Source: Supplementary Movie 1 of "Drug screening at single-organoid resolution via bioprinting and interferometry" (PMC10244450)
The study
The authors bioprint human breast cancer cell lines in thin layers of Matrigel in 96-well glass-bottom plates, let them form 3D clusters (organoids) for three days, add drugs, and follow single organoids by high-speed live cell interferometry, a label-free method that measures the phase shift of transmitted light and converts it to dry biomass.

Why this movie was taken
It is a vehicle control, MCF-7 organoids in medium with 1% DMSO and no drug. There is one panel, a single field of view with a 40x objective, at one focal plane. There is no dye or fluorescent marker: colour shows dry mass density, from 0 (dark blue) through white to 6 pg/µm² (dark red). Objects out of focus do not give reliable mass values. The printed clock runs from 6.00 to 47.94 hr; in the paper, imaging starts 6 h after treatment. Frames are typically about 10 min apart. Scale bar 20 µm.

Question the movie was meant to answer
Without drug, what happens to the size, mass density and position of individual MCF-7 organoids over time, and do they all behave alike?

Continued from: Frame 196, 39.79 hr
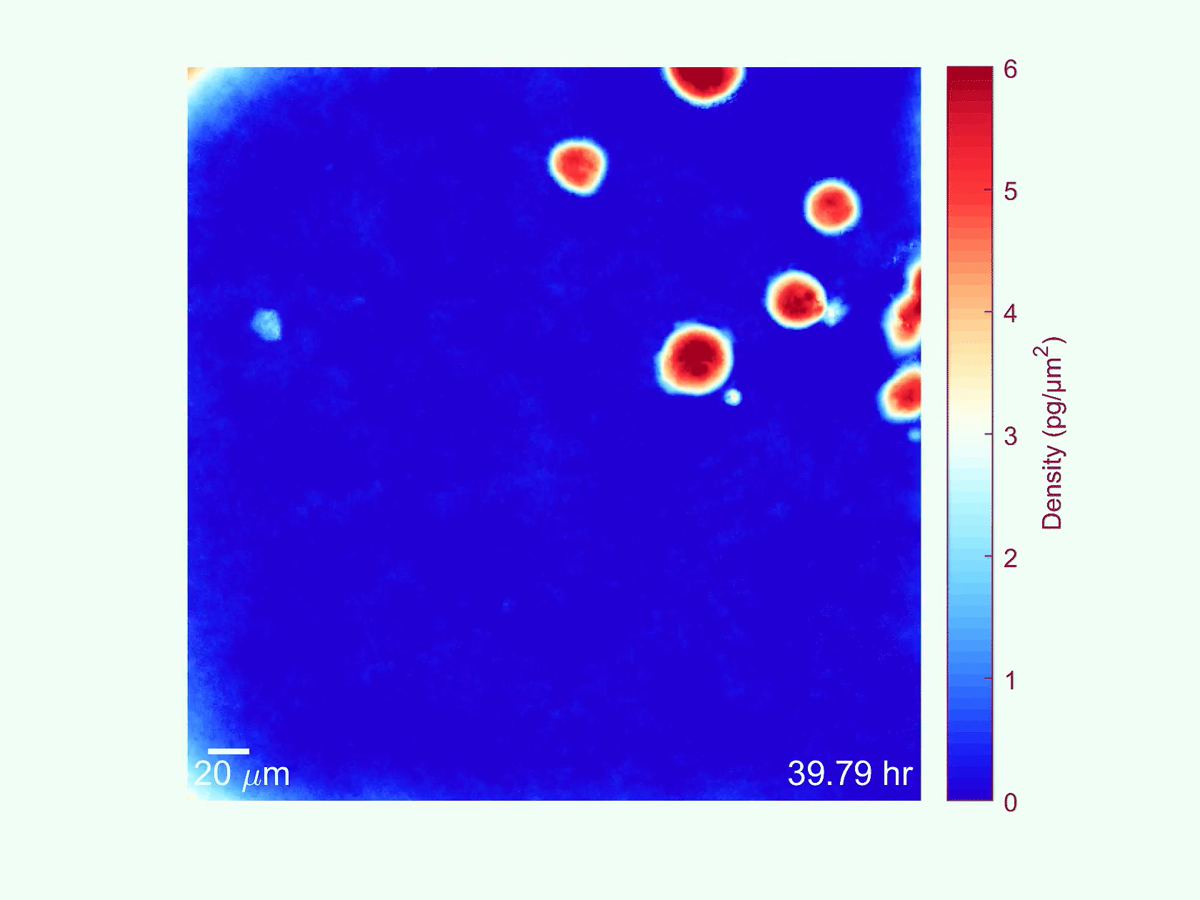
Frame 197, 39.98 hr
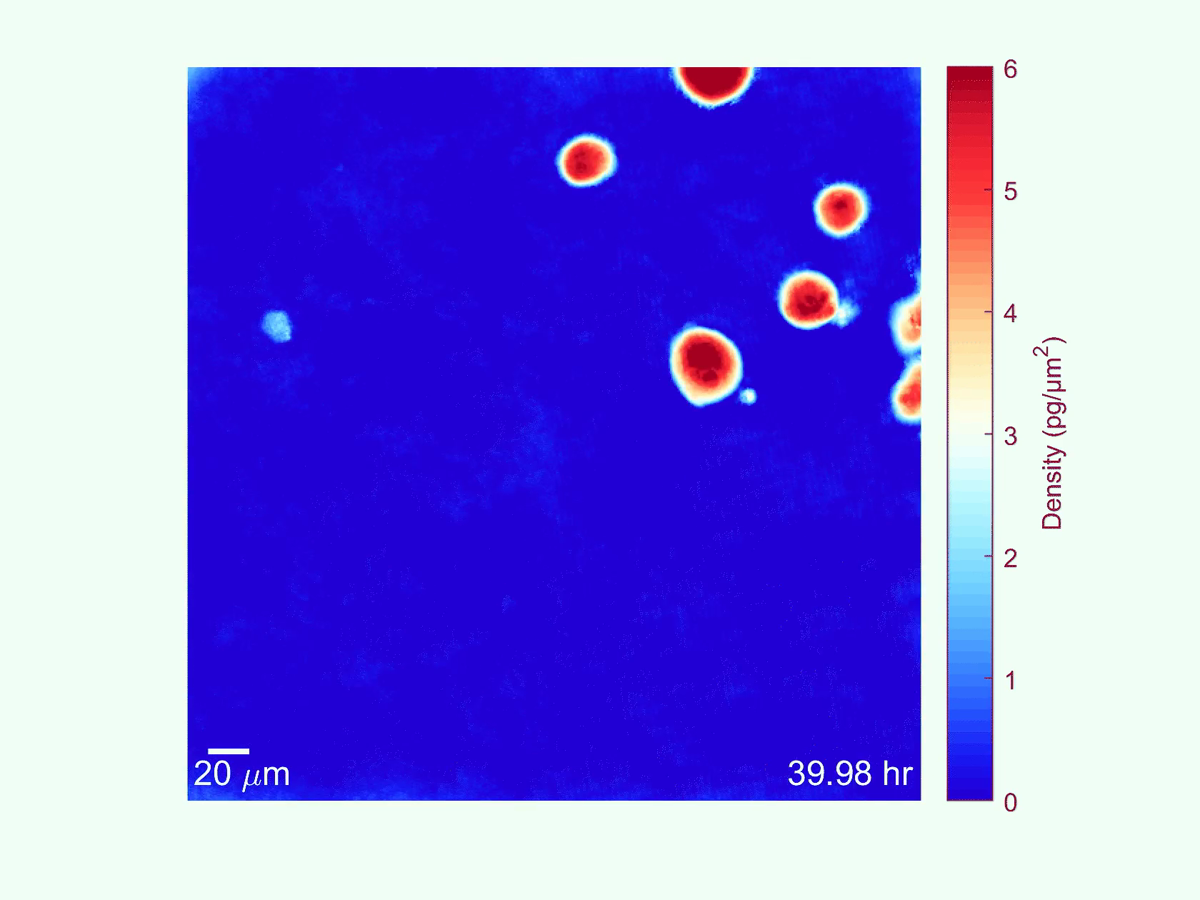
The middle organoid reshapes too fast for growth. Within about 11 minutes, the blunt bulge on the side away from its satellite is gone and the organoid lengthens on an axis running roughly past the satellite, to about 39 µm, with a blunt end where it had been rounded. Its core stays at or above 6 pg/µm², now with a second dense spot toward that end. Turning of the whole cluster, or cells shifting within it, would explain this. The bulge is therefore passing, but the equal-area diameter stays near 36 µm and the summed mass changes by only about 2%, so the growth I noted at 39.79 hr does not depend on the bulge. No separating daughters are visible.

The uppermost complete organoid withdraws its pointed side, becomes a crosswise oval and densifies slightly at the same summed mass, consistent with surface retraction, turning or a focus change. The rightmost isolated and formerly pale-centred organoids barely change.

At the edge, the shared 5 µm drift carries much of the upper mass out of view, so its loss and paling cannot be read as lost biomass.

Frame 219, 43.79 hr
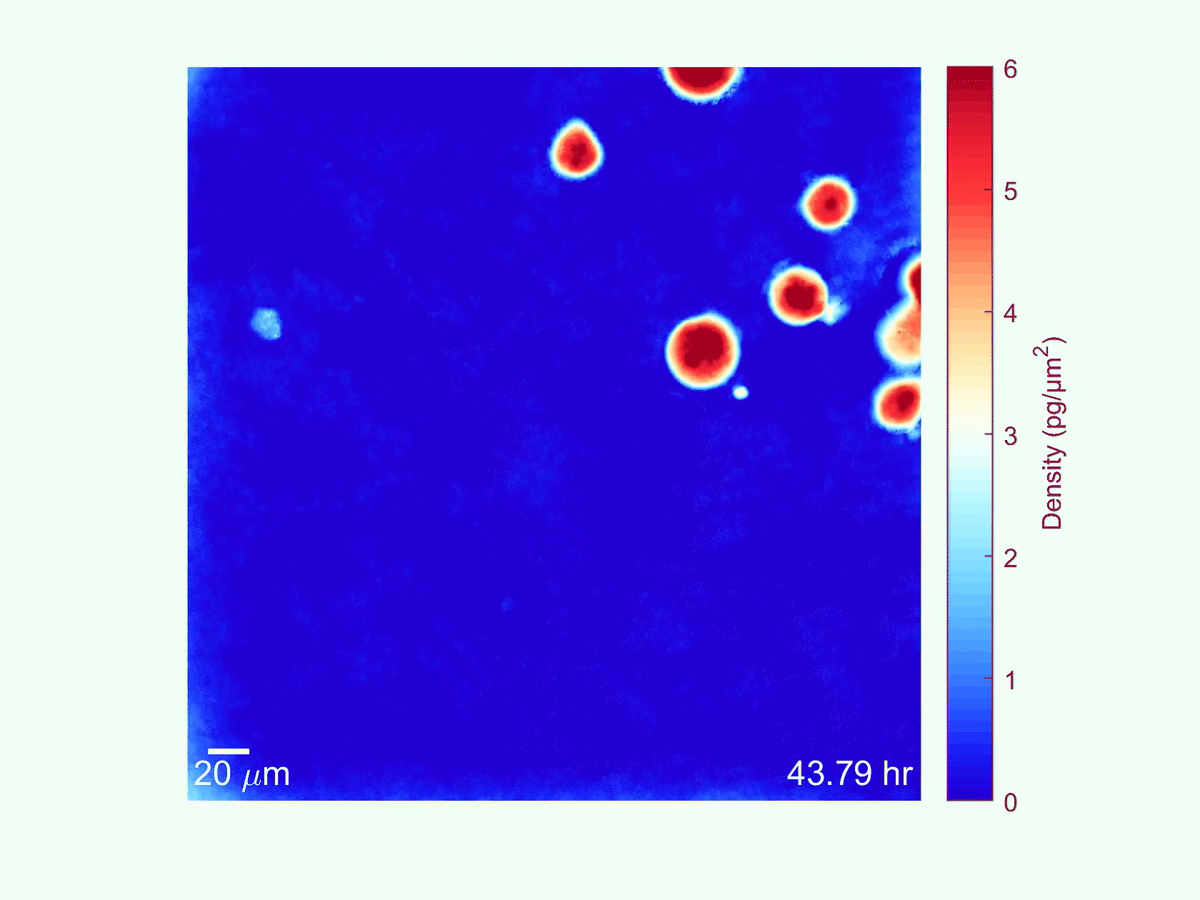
The middle organoid settles into a round shape and keeps its extra density, strengthening the case for growth. Its blunt end is gone by 40.67 hr, and it stays about 36 µm across while the region at or above 6 pg/µm² widens to fill most of its core. Rounding into a thicker body could contribute, and the scale's ceiling hides any further gain. It moves roughly 6 µm beyond drift while its satellite stays put and becomes more compact.

The formerly pale-centred organoid keeps its outline but holds a broad core at or above 6 pg/µm² from 41.87 hr. Slow mass gain or a filling lumen are possible, as is turning.

The uppermost complete organoid repeatedly rounds and points, ending as a teardrop, probably from surface cells pushing out and retracting. The rightmost isolated one barely changes.

At the edge, the middle lobe falls from about 5 to below 4 pg/µm² between 42.56 and 43.08 hr as it widens, suggesting flattening or lost focus.

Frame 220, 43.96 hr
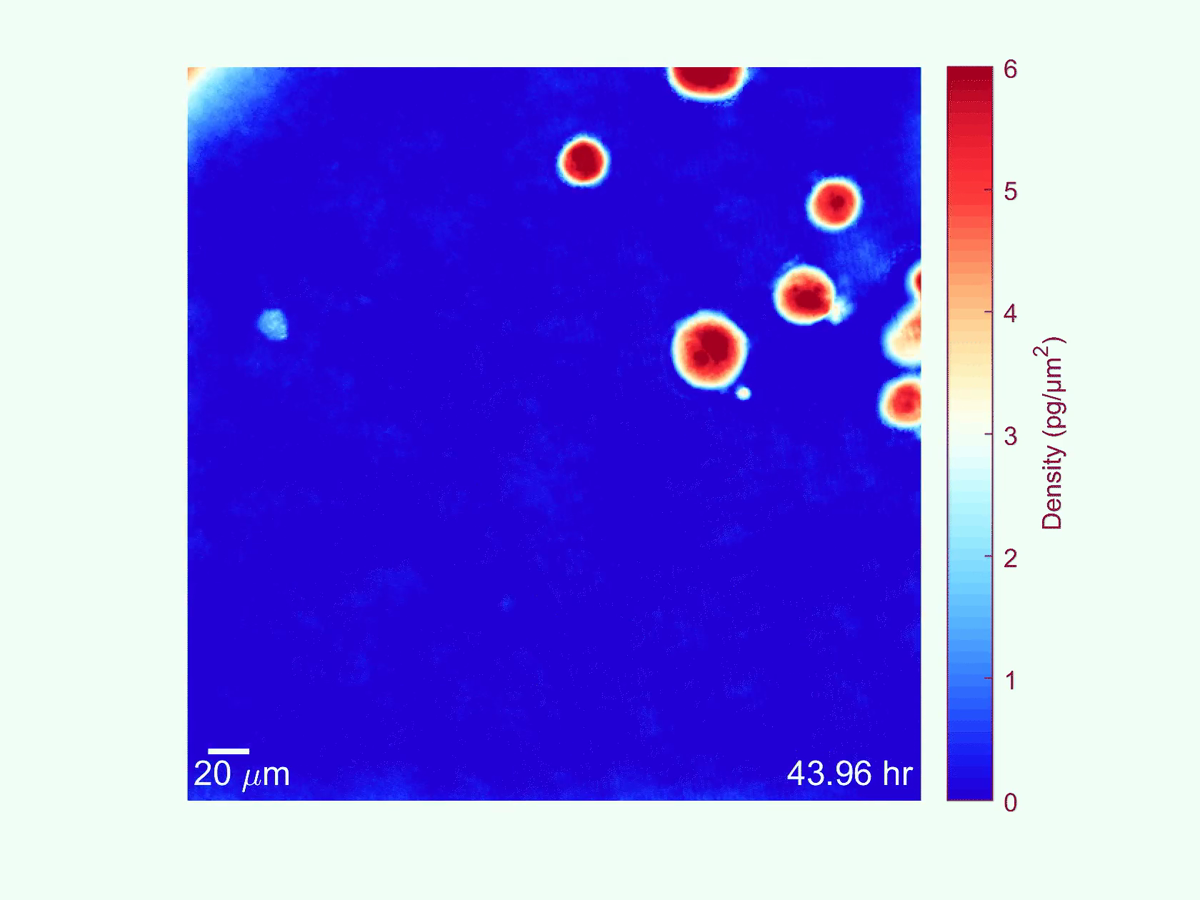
The uppermost complete organoid pulls in its point and rounds up within about 10 minutes. Its long axis shortens from roughly 28 to 25 µm at nearly constant width, while its core rises from a small patch at 6 pg/µm² to a broad one. Its summed mass changes by no more than about 4%, so the same material is being drawn into a rounder, thicker body, probably as surface cells retract a protrusion by actomyosin contraction. Turning so that the point tilts out of the plane is also possible.

The middle organoid stays about 36 µm across, but its densest region breaks up and becomes notched on one side. The extent of that region therefore flickers with cell position or depth, so its filling out at 43.79 hr was weaker evidence of growth than I suggested. In the formerly pale-centred organoid, the densest material shifts toward the side body, again suggesting internal turning.

The shared drift is about 3 µm. The haze in the empty upper corner has no cell outline and is probably background phase error, not new biomass.

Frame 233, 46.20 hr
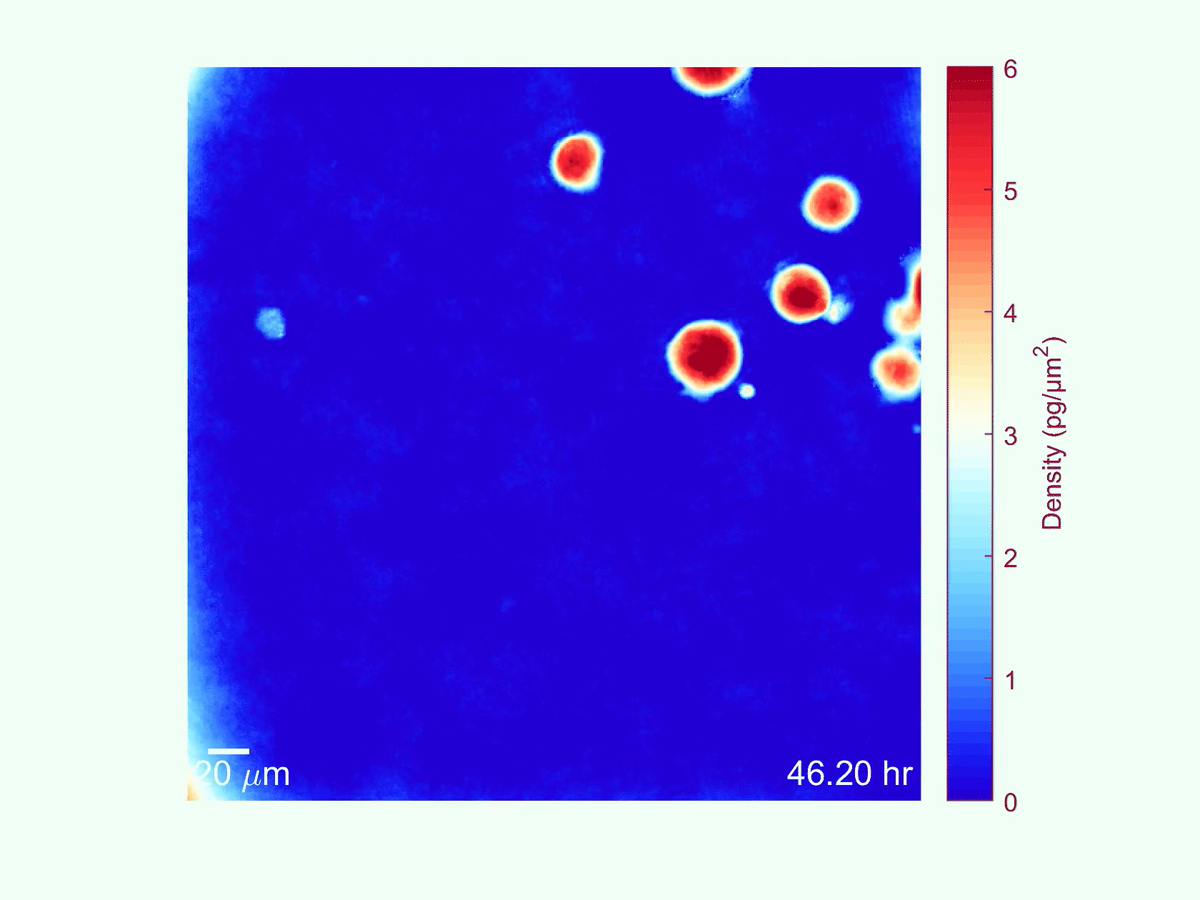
The uppermost complete organoid keeps cycling between a rounded, dense form and an elongated, paler one, so its rounding at 43.96 hr was one turn of a cycle, not a settled state. It lengthens as its core falls to about 5 pg/µm² by 44.31 hr, changes axis, rounds up and densifies at or above 6 by 45.17 hr, then pales again and ends as a teardrop. Density rising whenever the organoid rounds suggests the same biomass being reshaped, probably by actomyosin-driven protrusion and retraction; tumbling in depth could look similar.

At the edge, the lower cluster moves roughly 14 µm toward the upper bodies, gradually and well beyond drift, as the middle lobe also shifts that way. The group draws together, perhaps by migration or pulling through the Matrigel, though only a narrow, low-density neck joins the lower pair.

The middle organoid's dense core fills in again while its width stays near 36 µm, so no further growth is resolved. The formerly pale-centred organoid stays dense, and the rightmost isolated one pales slightly.

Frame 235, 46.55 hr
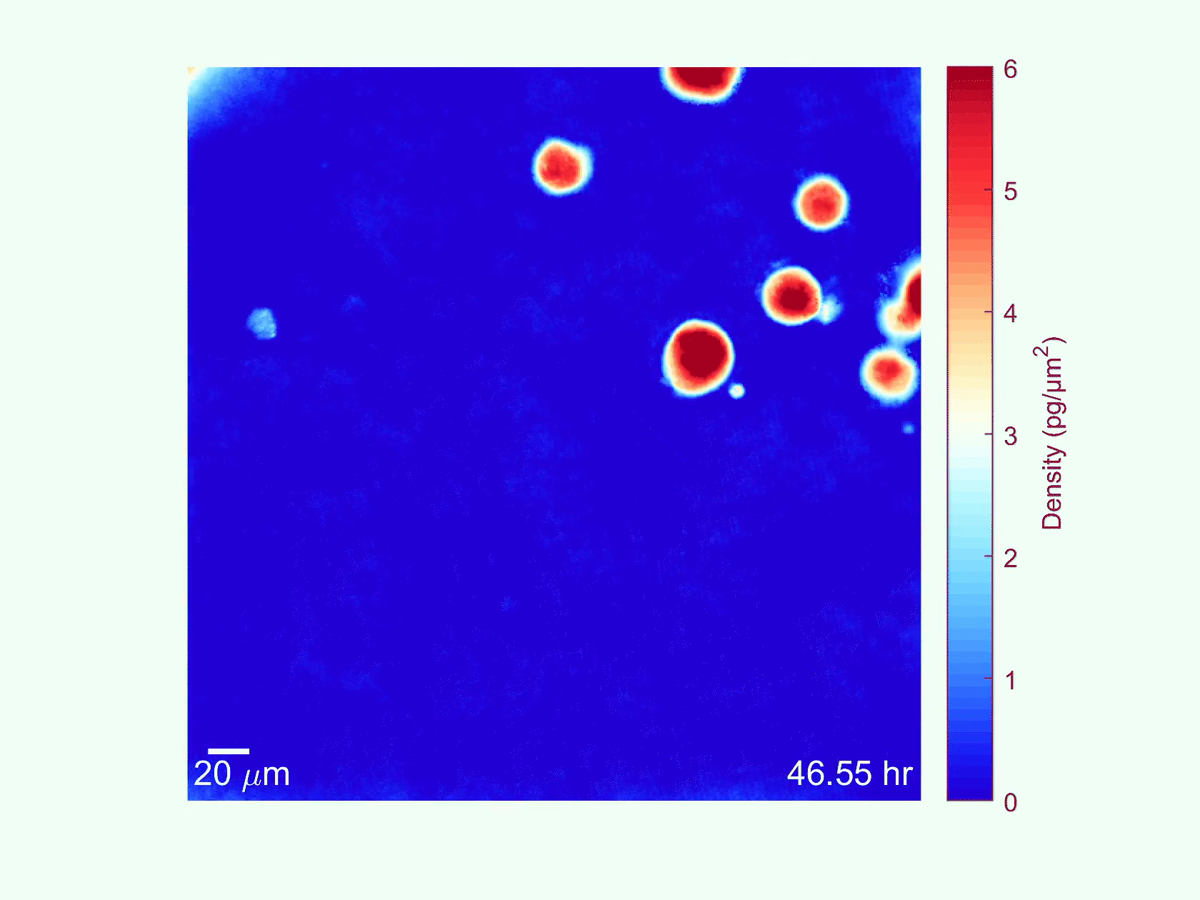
The uppermost complete organoid continues its shape cycle. It pulls in its teardrop point, becoming rounder and denser by 46.38 hr, with a core near 6 pg/µm². Ten minutes later it has widened crosswise, and the core has paled to about 5. Synthesis and loss can't reverse this quickly, so the same biomass is probably being redistributed by actomyosin-driven retraction and protrusion, or the organoid is tumbling. It also moves roughly 4 µm beyond the shared drift of 4–5 µm, so reshaping and displacement occur together here.

The middle organoid changes from nearly round to a slightly slanted oval, about 34 by 37 µm, while its core at or above 6 pg/µm² broadens. That is probably cell shifting or turning, not 20 minutes of growth.

At the edge, the lower cluster flattens, then rounds, its denser part ending on the side facing the upper bodies. It moves mostly with the drift, so the group's drawing together has paused. The formerly pale-centred organoid barely changes.

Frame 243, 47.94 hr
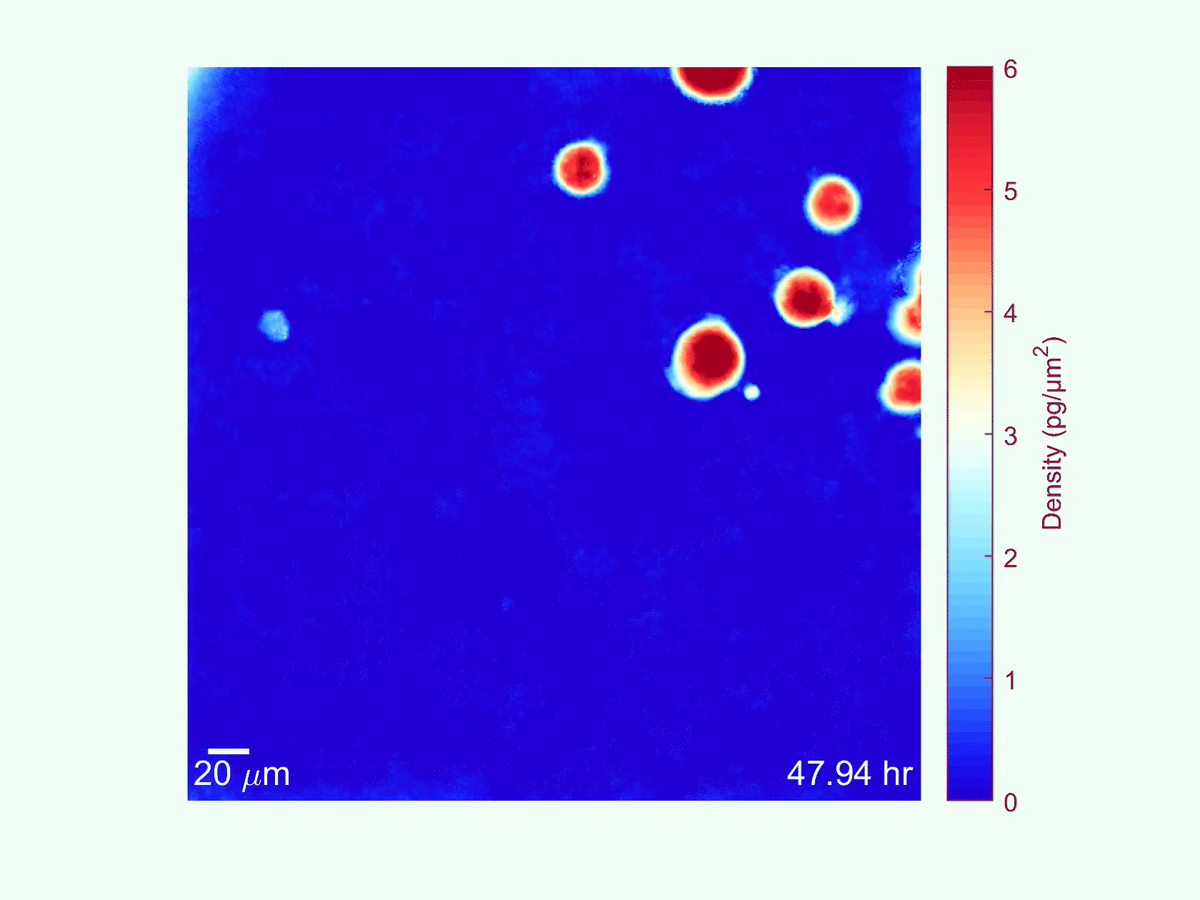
The uppermost complete organoid repeatedly pushes out and withdraws a pale, low-mass bulge. It points toward the top field edge at 46.74 hr, swings to the opposite flank by 47.08 hr, then returns before the organoid rounds up at 47.94 hr with denser spots inside. The dense body changes less than the bulge, and the summed mass varies by only a few percent, so surface protrusion or blebbing, probably driven by actomyosin, now fits better than tumbling of the whole cluster. The organoid also ends about 4 µm beyond the shared 5–6 µm drift, toward the bulging side.

The lower edge cluster rounds and densifies while moving about 7 µm away from the upper bodies, leaving a clear gap, so their drawing together at 46.20 hr was temporary.

The middle organoid gains a pale shoulder away from its satellite and measures about 35 by 40 µm, but this is reshaping within an hour. Over the movie all four complete organoids gain mass, unequally: the middle one from 2.2 to at least 4.8 ng, the formerly pale-centred one from about 2.1 to 3.0, the uppermost from 1.7 to 2.3 with over half of that before 18 h, and the rightmost from 1.65 to 2.2. Untreated organoids therefore behave differently in growth rate as well as in shape.

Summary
MCF-7 cells hold together in Matrigel as rounded clusters that gain dry mass slowly, while cell movement changes their shape within minutes. At 6 h the complete organoids are about 23–28 µm across, and one has a pale interior, perhaps a vacuole or fluid-filled space. Growth is steady beneath the reshaping. The middle organoid gains about 2% of its mass per hour from the start, about 28% by 17.6 h, and ends near 35 by 40 µm. The pale-centred one first redistributes its contents at constant mass, then gains mass from about 15 h and is densely filled by 39.98 h. The uppermost complete organoid grows as fast as the middle one until about 13 h, slows, and from about 30 h alternates between round, dense and elongated, paler forms. Clusters at the field edge touch, part and change partners. Minute-scale changes leave summed mass nearly constant, so they fit protrusion, turning or focus, not synthesis. No division is visible, and cell number is unknown.

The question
The movie answers it for four complete organoids. Summed from the displayed density between 6.00 and 47.94 hr, the middle one rises from about 2.2 to at least 4.8 ng (27 to 36–37 µm; doubling in about 35 hours), the pale-centred one from 2.1 to 3.0 ng (27 to 28 µm), the uppermost from 1.7 to 2.3 ng and the rightmost from 1.65 to 2.2 ng (both from 23–24 to about 26.5 µm). A faint reference body and the small satellite stay flat, so this is not a drifting baseline. The organoids clearly do not behave alike: all grow, but only one doubles. Relative to the reference body they end only about 3–8 µm from their starting positions, despite excursions of up to 15 µm. The scale saturates, so the middle organoid's gain is a lower bound, and one focal plane and few organoids limit comparison.

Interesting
First, the pale-centred organoid's centre densifies from about 3.6 to 4.7 pg/µm² by 15.5 h with no mass gain, then its mass climbs about 40% while it widens by only 1–2 µm. Redistribution seems to come first and real gain second. Parental MCF-7 cells lack CEACAM1 and fail to form lumens in 3D [PMC3276115], so a shrinking vacuole, or cells filling a fluid space, is likelier than a polarised lumen. Confidence is moderate, because focus could bias early values. Confocal stacks of membrane, nuclear and apical markers with integrated mass would test it.

Second, the uppermost organoid slows from nearly 2% to below 0.5% per hour before its vigorous reshaping begins. Its projected area and peak density move oppositely at nearly constant mass, so the cycling redistributes material. Whether slowing and surface activity are linked is unknown from one organoid; actomyosin is a guess. Imaging F-actin with and without blebbistatin while tracking mass would test it, and a caspase reporter would distinguish blebbing from early death.

Third, edge clusters join and separate repeatedly without lasting fusion. Matrix between them or immature E-cadherin junctions could prevent it. Confidence is low, since they may overlap in depth and are cut off. Three-dimensional imaging of E-cadherin and laminin, with E-cadherin blocking, would show whether junctions form.

